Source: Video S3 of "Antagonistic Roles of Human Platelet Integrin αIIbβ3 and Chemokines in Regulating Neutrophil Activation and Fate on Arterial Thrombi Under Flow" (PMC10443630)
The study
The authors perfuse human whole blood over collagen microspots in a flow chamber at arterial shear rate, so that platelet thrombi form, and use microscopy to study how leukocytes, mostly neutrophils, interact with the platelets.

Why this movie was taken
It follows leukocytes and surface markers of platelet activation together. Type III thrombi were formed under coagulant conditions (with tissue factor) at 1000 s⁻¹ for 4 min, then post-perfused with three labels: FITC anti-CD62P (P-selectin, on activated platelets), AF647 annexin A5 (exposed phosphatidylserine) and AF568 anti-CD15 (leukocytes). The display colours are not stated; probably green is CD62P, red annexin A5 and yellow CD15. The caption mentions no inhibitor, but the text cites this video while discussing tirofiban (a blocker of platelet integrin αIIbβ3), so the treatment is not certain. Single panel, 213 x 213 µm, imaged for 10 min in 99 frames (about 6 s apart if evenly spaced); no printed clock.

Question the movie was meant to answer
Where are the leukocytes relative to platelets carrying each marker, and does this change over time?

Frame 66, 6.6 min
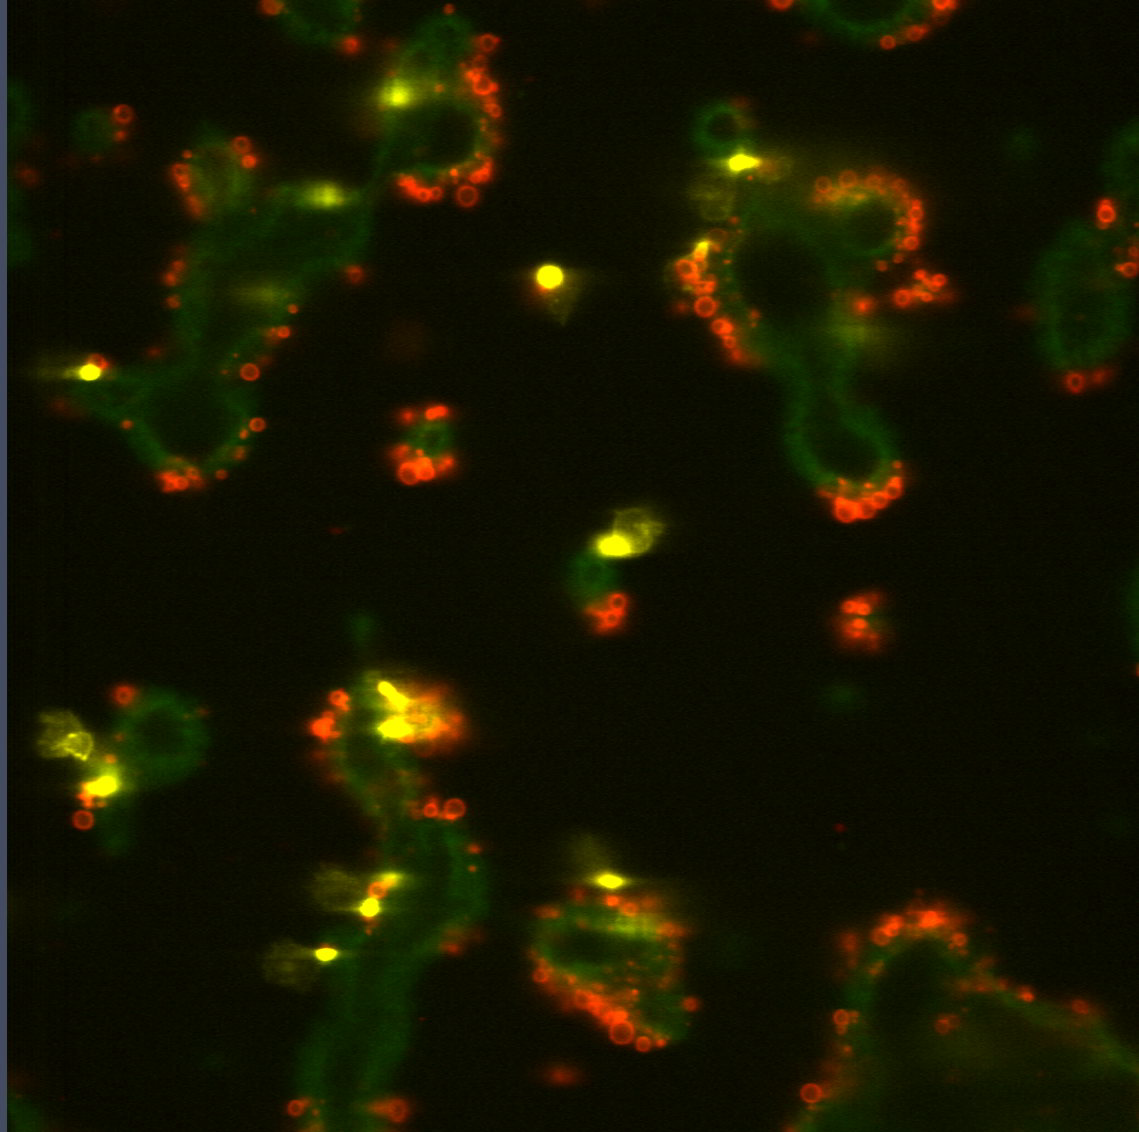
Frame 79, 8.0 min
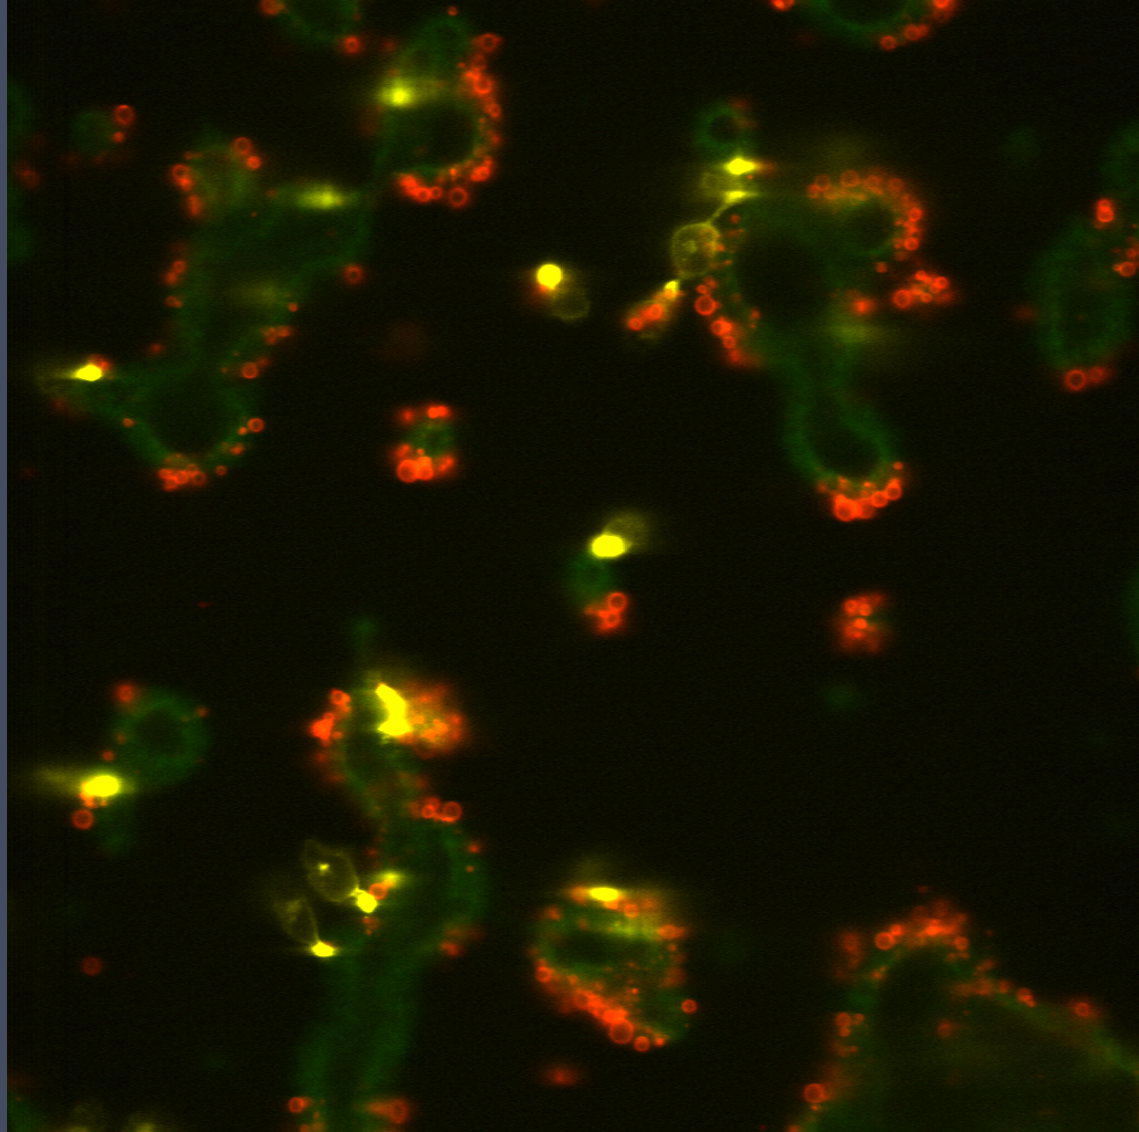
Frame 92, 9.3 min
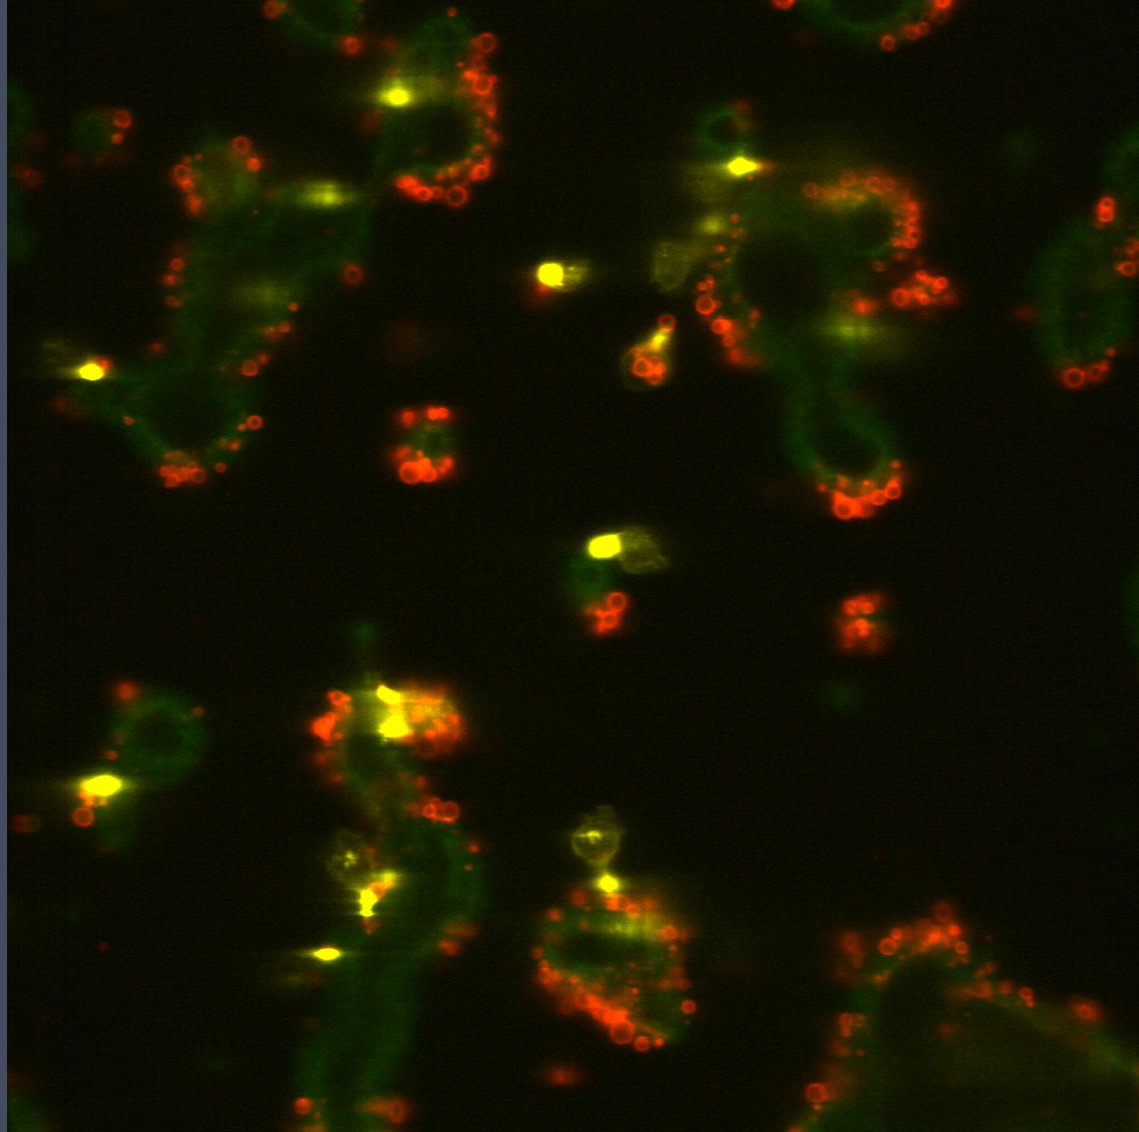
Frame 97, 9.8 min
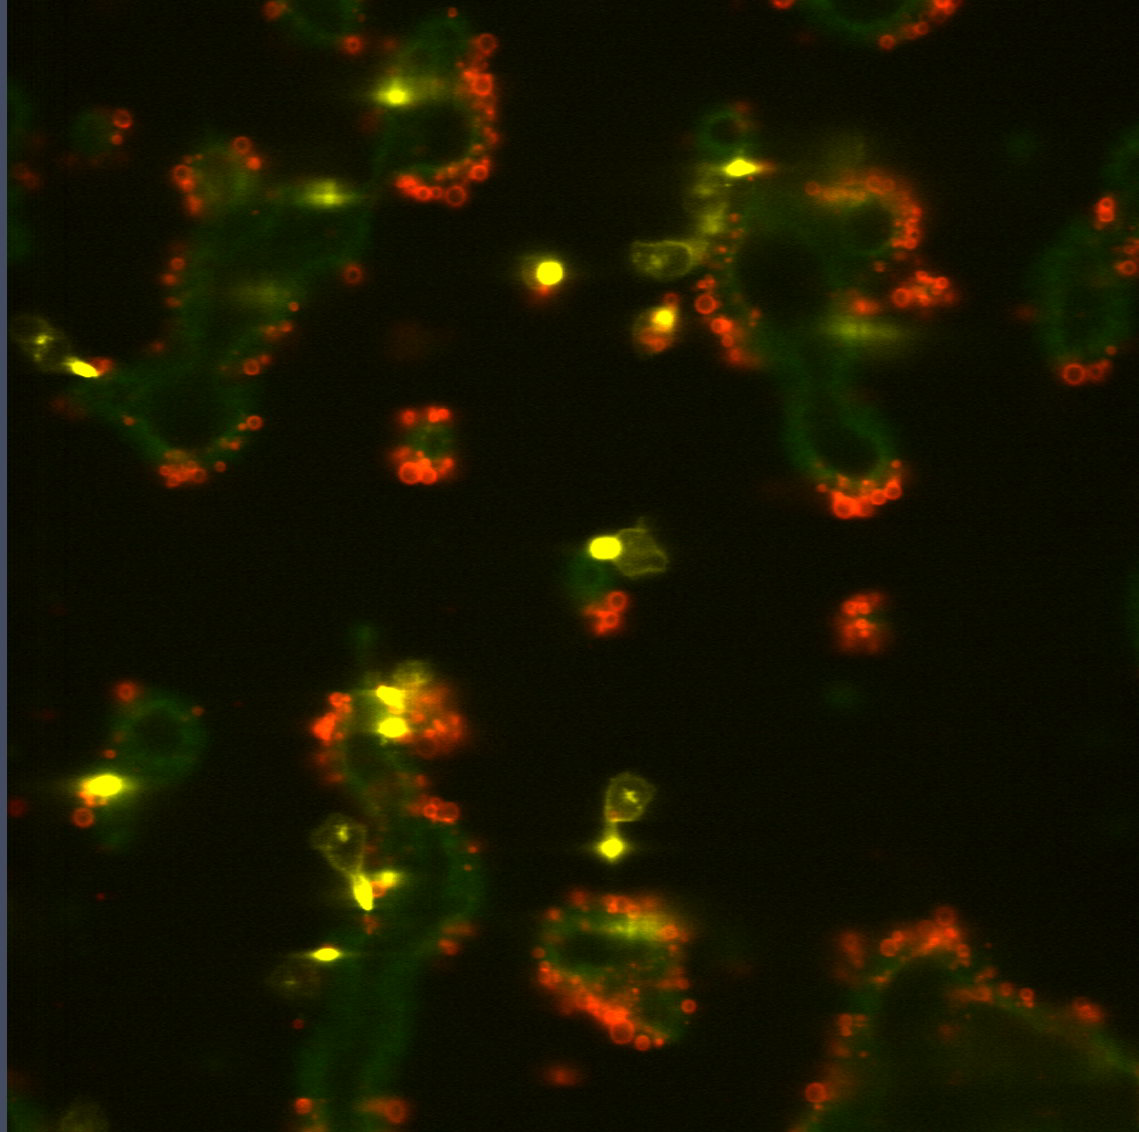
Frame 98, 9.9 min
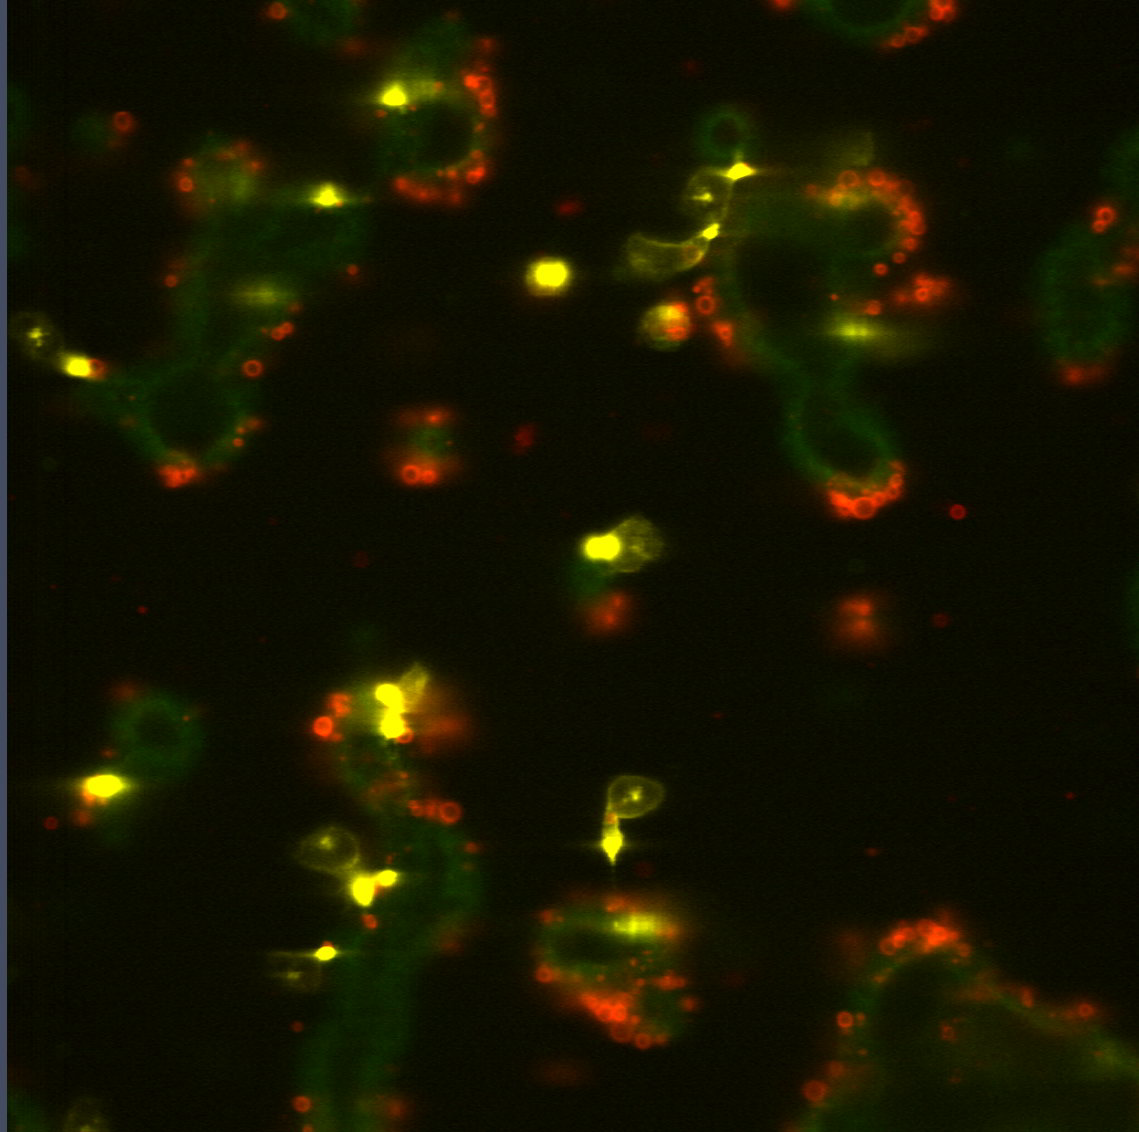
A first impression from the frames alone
A leukocyte gathers procoagulant platelets, carries them off the thrombus, and ends with the rings over its own body. Seen: a CD15/annexin A5 double-positive patch moves along the thrombus flank (about 6.2-6.8 min), merges with a procoagulant cluster, and lies beyond the margin by 8.0-8.6 min. The annexin A5 rings lie within a faint CD15 body outline, with the CD15 cap trailing toward the thrombus. By 9.9-10.0 min the body is round with several rings projected over it. Known: neutrophils bind activated platelets and can ingest phosphatidylserine-bearing material. Inference: the cell strips procoagulant platelets from the rim and carries them, possibly starting to engulf them. This would relocate coagulant surface. The background mentions adhesion only.

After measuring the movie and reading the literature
White blood cell carries procoagulant platelets off clot
In one event, a crawling white blood cell, probably a neutrophil, gathers swollen clot-promoting platelets at the edge of a blood clot and carries the cluster a few micrometres away, a behaviour another group had already reported.

One event, in one cell of one movie, is real: a CD15-positive leukocyte, probably a neutrophil, gathers annexin A5-positive balls at a thrombus edge and carries them off. Whether any are engulfed, which receptors hold them, and whether the cell supplies the force could not be tested: there is one optical plane, no platelet marker on the cargo, no blockade and no beads.

The cell already holds balls when it comes into clear view at about frames 48-60. At frames 62-71 it pushes into a second rim cluster; one ball leaves the cluster, appears at the cell's outer edge and joins the cargo. At frames 76-80 the cell steps away with the cluster, its bright CD15 cap trailing. Rim annexin falls 38% from frames 61-63, or 32% from frames 44-52. None of 26 comparable boxes elsewhere fell as far, though two fell by 29-32%, so focus is not fully excluded. The cap moves 15.4 µm net; of 10 other tracked caps, seven moved less than 2 µm and none shared its path.

At frames 82-88 a beaded CD15-positive strand joins the cap to another annexin ring, which then follows the cell to frame 97. It looks like a platelet being pulled off the rim, but the evidence is weaker than that. The ring is absent in frames 79-81, appears where the rim and a second leukocyte meet, and the rim signal had already fallen. It may have come from the other cell or from another height.

Engulfment is not supported. Rings overlie the body in frames 90-94, but could lie above or below it, and the striking final view at frames 98-99 coincides with a focus change. The cell turns back before the end. Another leukocyte left a rich rim with its platelets behind, so collection is not inevitable.

The source paper counts polymorphonuclear cells interacting with phosphatidylserine-exposing platelets (Fig. 5G), and Fig. S11, a still of this movie, notes overlap of red and yellow. Removal is not described in the passages read. Its two other movies lack these labels.

The behaviour is already published: in 2022 another group reported that crawling granulocytes bear, collect and 'tear away' annexin V-positive platelets from collagen thrombi (PMC8819951). What is left as new is the arterial-shear, tissue-factor setting and one ambiguous strand. Gathering and carrying are supported for this cell; engulfment is not.

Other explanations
Engulfment under way: 10-15%, not excluded. For: rings over the body in frames 90-94. Against: balls stay round and rearrange at the periphery, one sits at the cap tip; the last frames change focus.
Focus, height or dye change explains the rim loss: about 10%. For: two of 26 control boxes fell to 0.68 and 0.71 with no such event examined there, and totals step at refocusing near frames 41-44. Against: 0 of 26 fell as far, the neighbouring rim rose, and individual balls are seen moving.
Residual flow or drifting platelets: about 3%. Against: cargo follows the cell through a reversal; 7 of 10 other caps moved less than 2 µm and none shared the path. No beads.
Leukocyte's own phosphatidylserine-positive blebs: about 4%. Against: a ball is followed from the rim; the cell keeps crawling.
Two cells at different heights: about 5%. Against: cap, body and cargo move together for over 20 frames.
For the strand only: the ring was handed over by the second leukocyte, or came into the focal plane, rather than being pulled from the rim. About as likely as rim origin, since it is absent in frames 79-81.

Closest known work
PMC8819951 (BMC Biol 2022), opened; nearest. Same: human blood over collagen in flow chambers; crawling granulocytes bear annexin V+ CD61+ platelets, with matched trajectories (Fig. 3L, typical of n=50); conclusion that they 'collect annexin-V-positive platelets from the growing thrombi'; caption of Additional file 7 says granulocytes 'tear away' these platelets (video not viewed). CD11b proposed. Differs: 100 s-1, thrombi growing in blood; here 1000 s-1 with tissue factor, rinsed. Left as new: only the setting and a rear strand (one case, not mentioned in the passages read).
PMC11552338 (2024), opened by keyword: similar assay with annexin V; no cargo passage returned.
PMC5826238, abstract only: neutrophils can phagocytose activated platelets; not shown here.
PMC6717295, abstract only: platelet microparticles coat leukocytes; no removal from thrombi.

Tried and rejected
My first reading, that the strand pulled a platelet off the rim: weakened. Rim annexin was already down before it (83.2 at frames 79-80, 79.7 after) and the ring is not seen at the rim in frames 79-81.
My first count of other caps (eight of ten under 2 µm) was wrong; it is seven of ten.
Against the reading: control boxes down to 0.68 and 0.71; measured cargo signal dipped in frames 82-85 and fell after 94 (118 to 55 thousand), partly where the saturated cap covers it, so cargo gain could not be balanced against rim loss.
Overlap of cargo with the CD15 outline (99-100%): rejected, as annexin colour leaks into green.
Early upper-rim loss, frames 9-21: not used, focus and labelling change.
Automated cap tracking failed before frame 63 and at 98-99; peak tracking of the small ring jumped. Debris analysis gave no flow direction.

